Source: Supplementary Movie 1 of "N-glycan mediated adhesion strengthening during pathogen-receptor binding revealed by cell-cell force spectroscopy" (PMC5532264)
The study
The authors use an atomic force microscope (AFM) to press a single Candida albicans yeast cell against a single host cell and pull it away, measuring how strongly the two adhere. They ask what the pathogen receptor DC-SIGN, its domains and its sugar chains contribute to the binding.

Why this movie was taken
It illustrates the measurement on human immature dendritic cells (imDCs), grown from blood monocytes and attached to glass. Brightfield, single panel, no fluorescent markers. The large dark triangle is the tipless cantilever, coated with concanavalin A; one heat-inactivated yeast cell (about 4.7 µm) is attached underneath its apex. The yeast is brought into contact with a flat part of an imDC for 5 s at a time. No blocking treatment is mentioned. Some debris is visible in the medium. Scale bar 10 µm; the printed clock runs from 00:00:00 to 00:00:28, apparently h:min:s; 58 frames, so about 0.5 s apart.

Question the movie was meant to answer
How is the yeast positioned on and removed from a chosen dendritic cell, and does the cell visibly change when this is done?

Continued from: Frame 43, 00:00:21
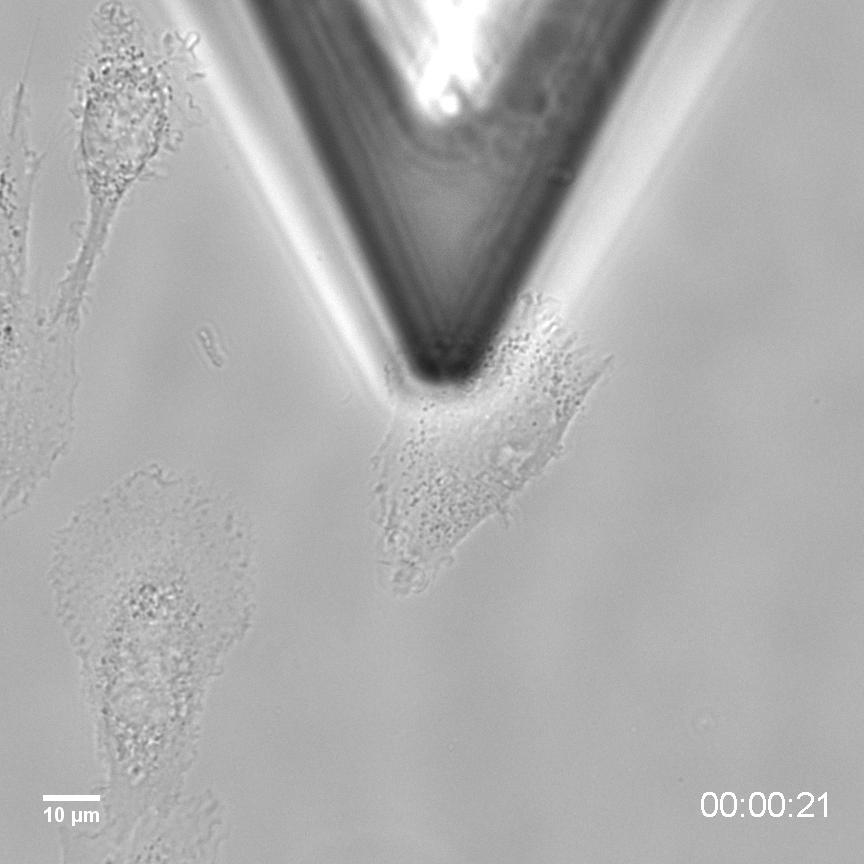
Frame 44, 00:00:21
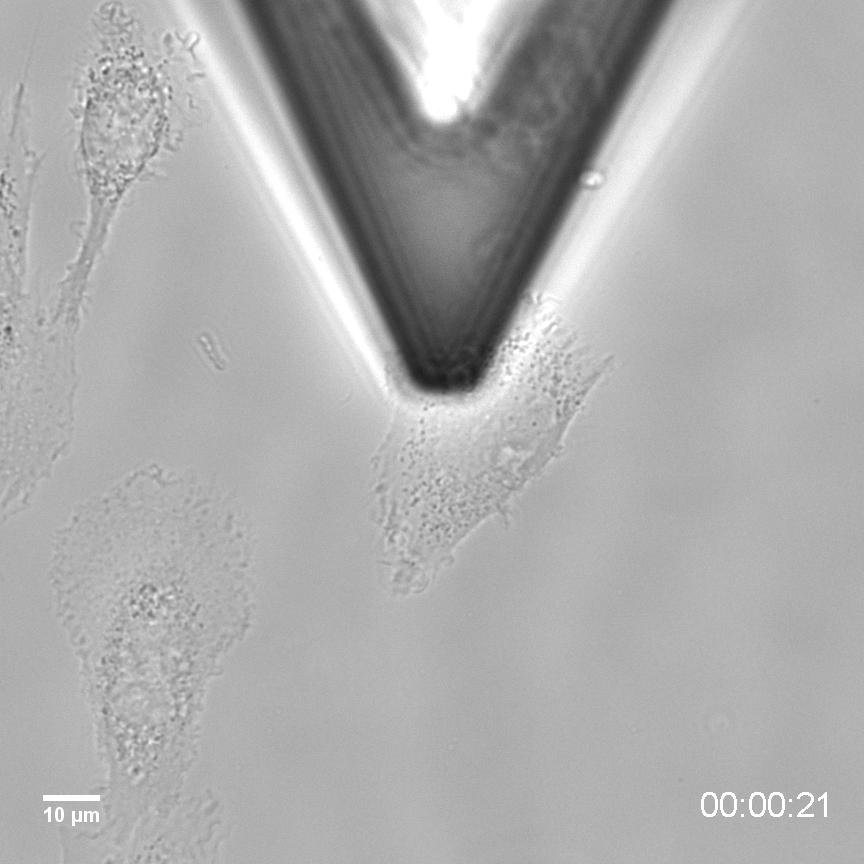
The dendritic cell is probably being approached by the yeast again, only about half a second after the lift. The cantilever partly regains its sharpness and its apex moves forward about 1.5 µm, while the free particle beside it is pushed outward by roughly 6 µm, the same displacement of medium as in the earlier descents. The cantilever is still softer than during the long hold, so it is probably still descending and renewed contact cannot be claimed.

The cell's granules, pointed corner and ruffled margin have not shifted, so the pull left no visible sideways deformation or recoil. The quick reversal makes full separation less certain than I suggested: the lift was brief, and any membrane tethers still joining the cell to the yeast could now be slackening instead of breaking. If the bonds did break, unbound DC-SIGN and other lectins would remain available on the membrane for another contact. Brightfield cannot distinguish these possibilities.

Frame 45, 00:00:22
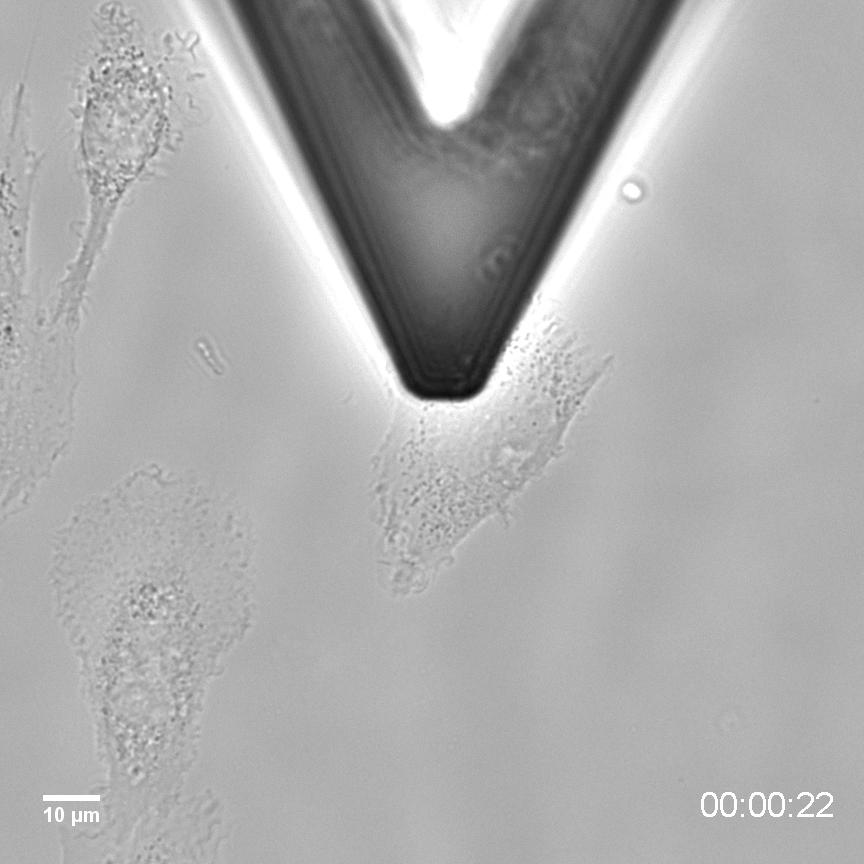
The dendritic cell is probably meeting the yeast again at the same patch of surface, so its lectins can begin a new round of binding. The cantilever finishes its descent and regains the sharpness and apex position of the long hold, which implies the same gentle depth. Its apex moves forward another 1 µm or so, and the free particle beside it is pushed outward by about 7 µm. Touch itself is still inferred this time, since granules beside the apex move by only a few hundredths of a micrometre at most.

The cell's granules, pointed corner and ruffled margin stay in place, so the earlier hold and pull left no visible sideways distortion. Returning to one patch matters: DC-SIGN that released its mannans can rebind, and diffusion in the membrane could replace receptors lost locally. In other adhesion experiments, pulling can also leave membrane or receptors on the probe, which would weaken later binding; neither can be seen here.

The faint ring at the apex fades as the cantilever sharpens. It was present over bare glass too, so it belongs to the cantilever's load and is probably the yeast leaving view against the darker apex.

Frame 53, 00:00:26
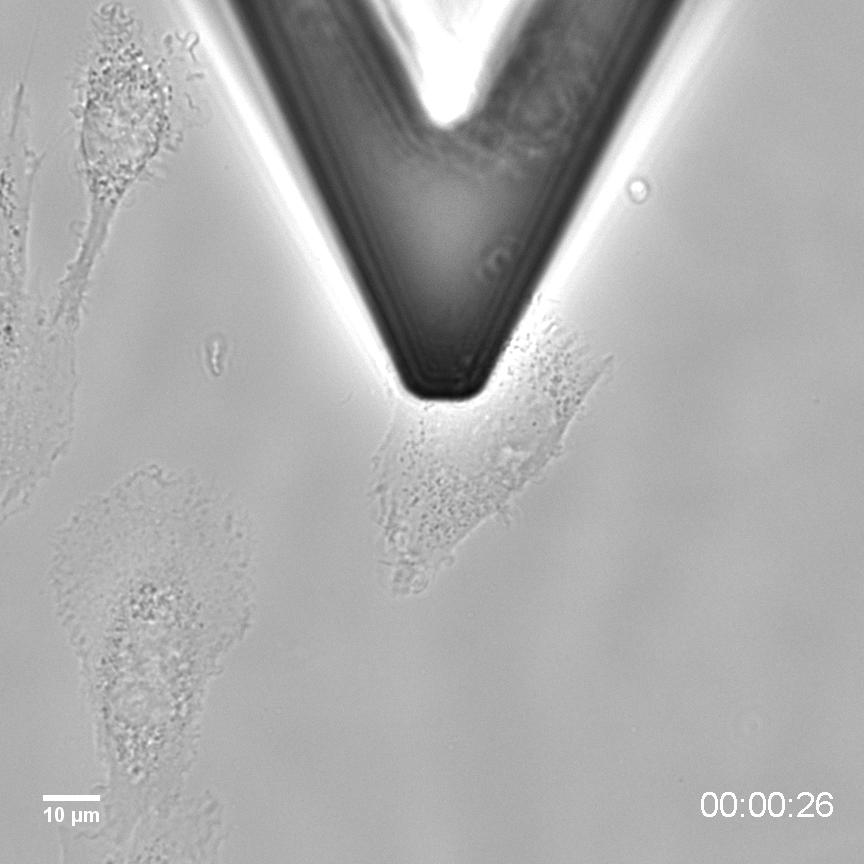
The dendritic cell is probably in a second sustained contact with the yeast, on the same patch as the first. The cantilever stays sharp and its apex fixed for about 4 s, again close to the stated 5 s hold, while the free particle beside it drifts only about 1 µm and the debris chain slowly turns. This supports reading the last descent as the start of a new measurement.

The cell responds no more visibly than before: its granules, pointed corner and ruffled margin keep their places, and no membrane rises around the apex. After two holds totalling roughly 8 to 9 s, this fits early, largely passive lectin-mannan binding. In other phagocytes, receptor signalling can begin within seconds, but cups usually take tens of seconds or longer to form, so the stillness does not exclude signalling or small actin changes beneath the cantilever. Whether the second grip is stronger or weaker would show only in the force record.

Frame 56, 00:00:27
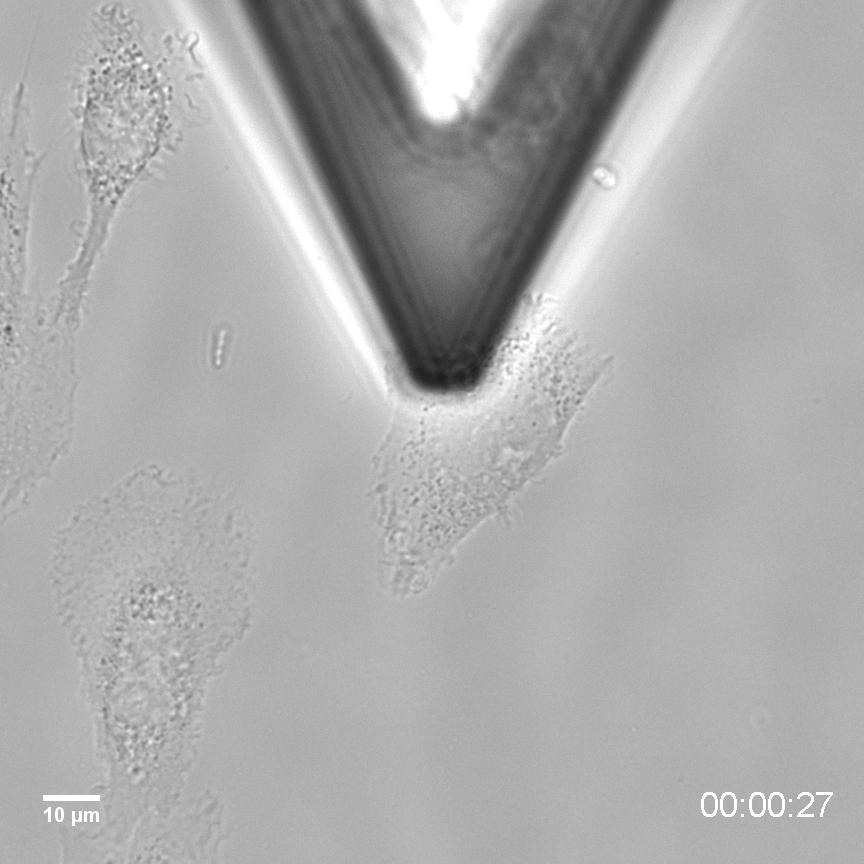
The dendritic cell's grip on the yeast after its second hold is probably now under load, after about 4.5 to 5 s of inferred contact. The cantilever softens very slightly at 27 s and then, within half a second, blurs as its apex draws back about 1.5 µm. The free particle beside it is drawn inward by about 6 µm, matching the start of the pull after the first hold.

The cell again does not visibly follow: its pointed corner and ruffled margin hold their places, no strand or fold rises toward the apex, and granules beside it move inward by only about 0.04 µm, as they would if a shallow dent relaxed. The second hold therefore built no grip strong enough to shift the cell visibly or peel it from the glass. Individual lectin-mannan bonds may be failing or drawing out thin tethers, neither of which would show here, so separation is not established. Granules exposed beside the narrowed apex show no obvious gathering or cup. Mottling within the apex probably combines the rounded outline carried by the cantilever, likely the yeast, with granules seen through its blurred edge.

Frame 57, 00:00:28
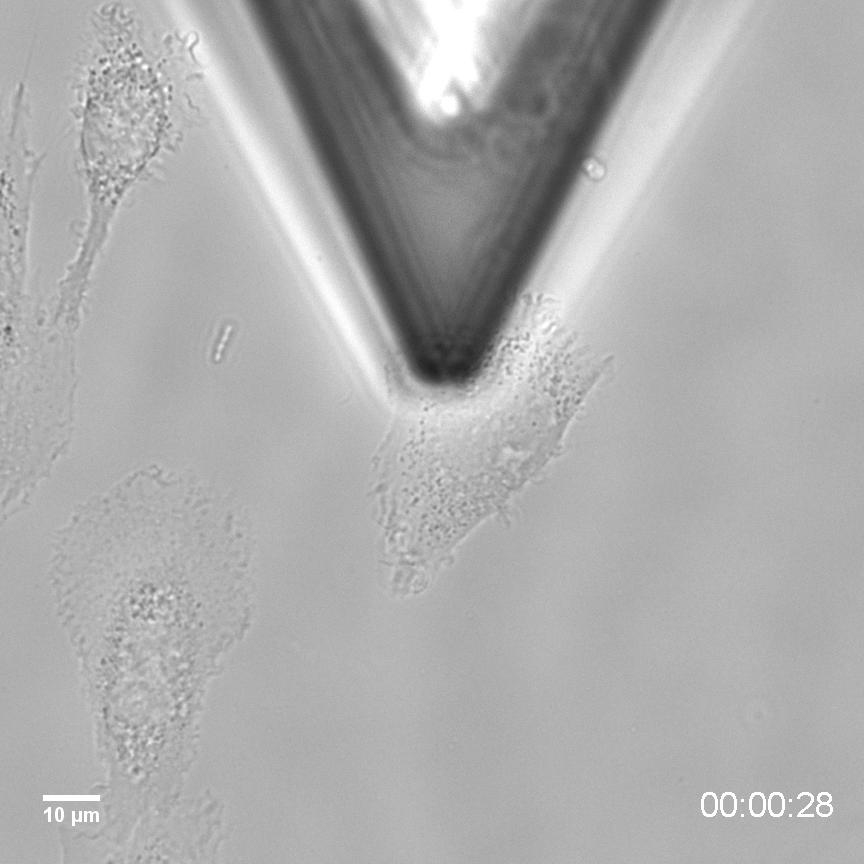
The dendritic cell is probably being released by the yeast after its second long hold, as the lift stretches or breaks whatever bonds and membrane tethers remain. The cantilever blurs further and its apex draws back roughly another 1 to 1.5 µm, while the free particle beside it moves inward by about 2 to 3 µm, consistent with a continuing rise.

The cell stays put: its pointed corner and ruffled margin hold their places, granules beside the apex move by no more than a few hundredths of a micrometre, and those newly exposed show no dent, fold or cup. Its anchorage has thus outlasted three lifts, one after the brief firm touch and two after the holds, with no visible spreading, retraction or engulfment. That fits a grip borne locally by lectin-mannan bonds and thin tethers, failing before the cell's adhesions to the glass. Complete separation, bond strength and DC-SIGN's share remain unseen, since they need the force record and receptor blocking, and signalling could have begun without any change in shape.

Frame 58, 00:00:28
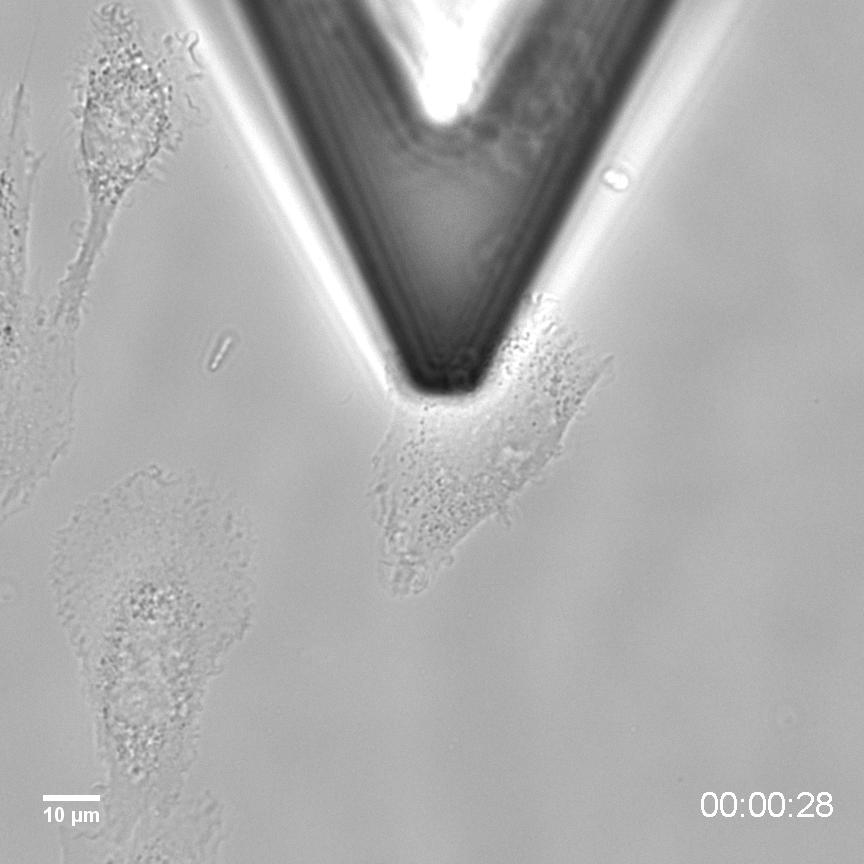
The dendritic cell is probably being approached by the yeast once more, the fourth lowering in all, before release from the second hold can be confirmed. The cantilever regains some sharpness, its apex moves forward about 1.5 to 2 µm, and the free particle beside it is pushed outward by roughly 4 to 5 µm, as in the earlier descents. It is still softer than during the holds, so renewed contact cannot be claimed.

The cell's granules, pointed corner and ruffled margin keep their places, showing no sideways recoil as the cantilever returns. The lift again reversed within about a second, so release is not secure: bonds may have broken, or surviving membrane tethers may now be slackening. If they broke, DC-SIGN and other lectins still on this patch could bind mannans again. One brief press and two inferred hold-and-pull cycles have thus left no large lasting change in the cell, which fits local, reversible adhesion and a cortex that largely recovers its shape, but does not exclude hidden signalling or receptor loss.

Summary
Immature dendritic cells probably hold *Candida* early on by lectins, including DC-SIGN, gripping wall mannans. Each contact here is probably too short for engulfment, and the dead yeast cannot respond, so a host reaction and the passive mechanics are what could show. From 0 to 6 s the cells rested. Between 6 and 9 s the stage carried them about 37 µm as a group, bringing a flat, granule-bordered part of one cell beneath the cantilever apex. At 13.5 s a brief, firm first touch pressed that cell: granules just beyond the apex moved outward by about 0.3 µm (up to 0.8 µm), recovered by about half within half a second of the peak, and were still about 0.1 µm out a second later. Two gentler probable holds followed, roughly 15.5–20 s and 22–26.5 s, each ending in a lift of about a second, and a fourth lowering began at 28 s. I infer the vertical moves from cantilever focus, apex shift and flow of a free particle. The target cell stayed spread and anchored, which suggests that any grip yielded locally, at bonds or membrane tethers, before the cell's adhesions to glass. The frames show neither bonds nor force.

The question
The movie answers this mostly. Positioning is clear: the stage moves the chosen cell, not the yeast, sideways under the apex (compare 00:00:00 with 00:00:12). Placement and removal are inferred: the cantilever sharpens and stays fixed during the holds (00:00:19, 00:00:26) and blurs as it lifts (14, 20–21 and 27–28 s). The cell does change, but slightly and briefly: its cytoplasm is pushed aside at 13.5 s and springs back, which is the best evidence of touch. During the holds and lifts, granules beside the apex move by only about 0.05 µm, and they jostle no more than in neighbouring cells or before contact. The pointed corner, main outline and granule field match at 12 and 28 s. The yeast is not clearly resolved, although a rounded outline carried at the apex is probably it. Complete separation is never seen. Vertical dents, thin tethers and signalling could be missed.

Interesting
1. The dendritic cell yields and recovers like a viscoelastic body: the outward shift of its granules fades within about 18 µm, then recoils fast and afterwards slowly. The shift is well supported; reading it as indentation by the yeast is likely, since flow alone moved nothing. The paper's other movie, on a CHO cell carrying DC-SIGN, shows a similar brief, deeper first touch with a smaller shift. Force-indentation curves with and without an actin inhibitor would test it.

2. The dendritic cells differ in shape: three are broad and flat, while one has a thicker body and a narrow process. The difference is clear, but its meaning is a guess: they may differ in maturation, migration or cortical tension, and so in grip. Force spectroscopy on both shapes, followed by DC-SIGN and CD83 staining, would test it.

3. The same patch is approached again about a second after each lift, and the first hold began before the cell had fully recovered from the first press. Surviving tethers, lost receptors, membrane left on the yeast or this residual deformation could make successive measurements dependent. The repeat approach is well supported; any effect on binding is unknown. Comparing force curves by contact number, rest time and fresh patches, with a membrane dye, would test it.

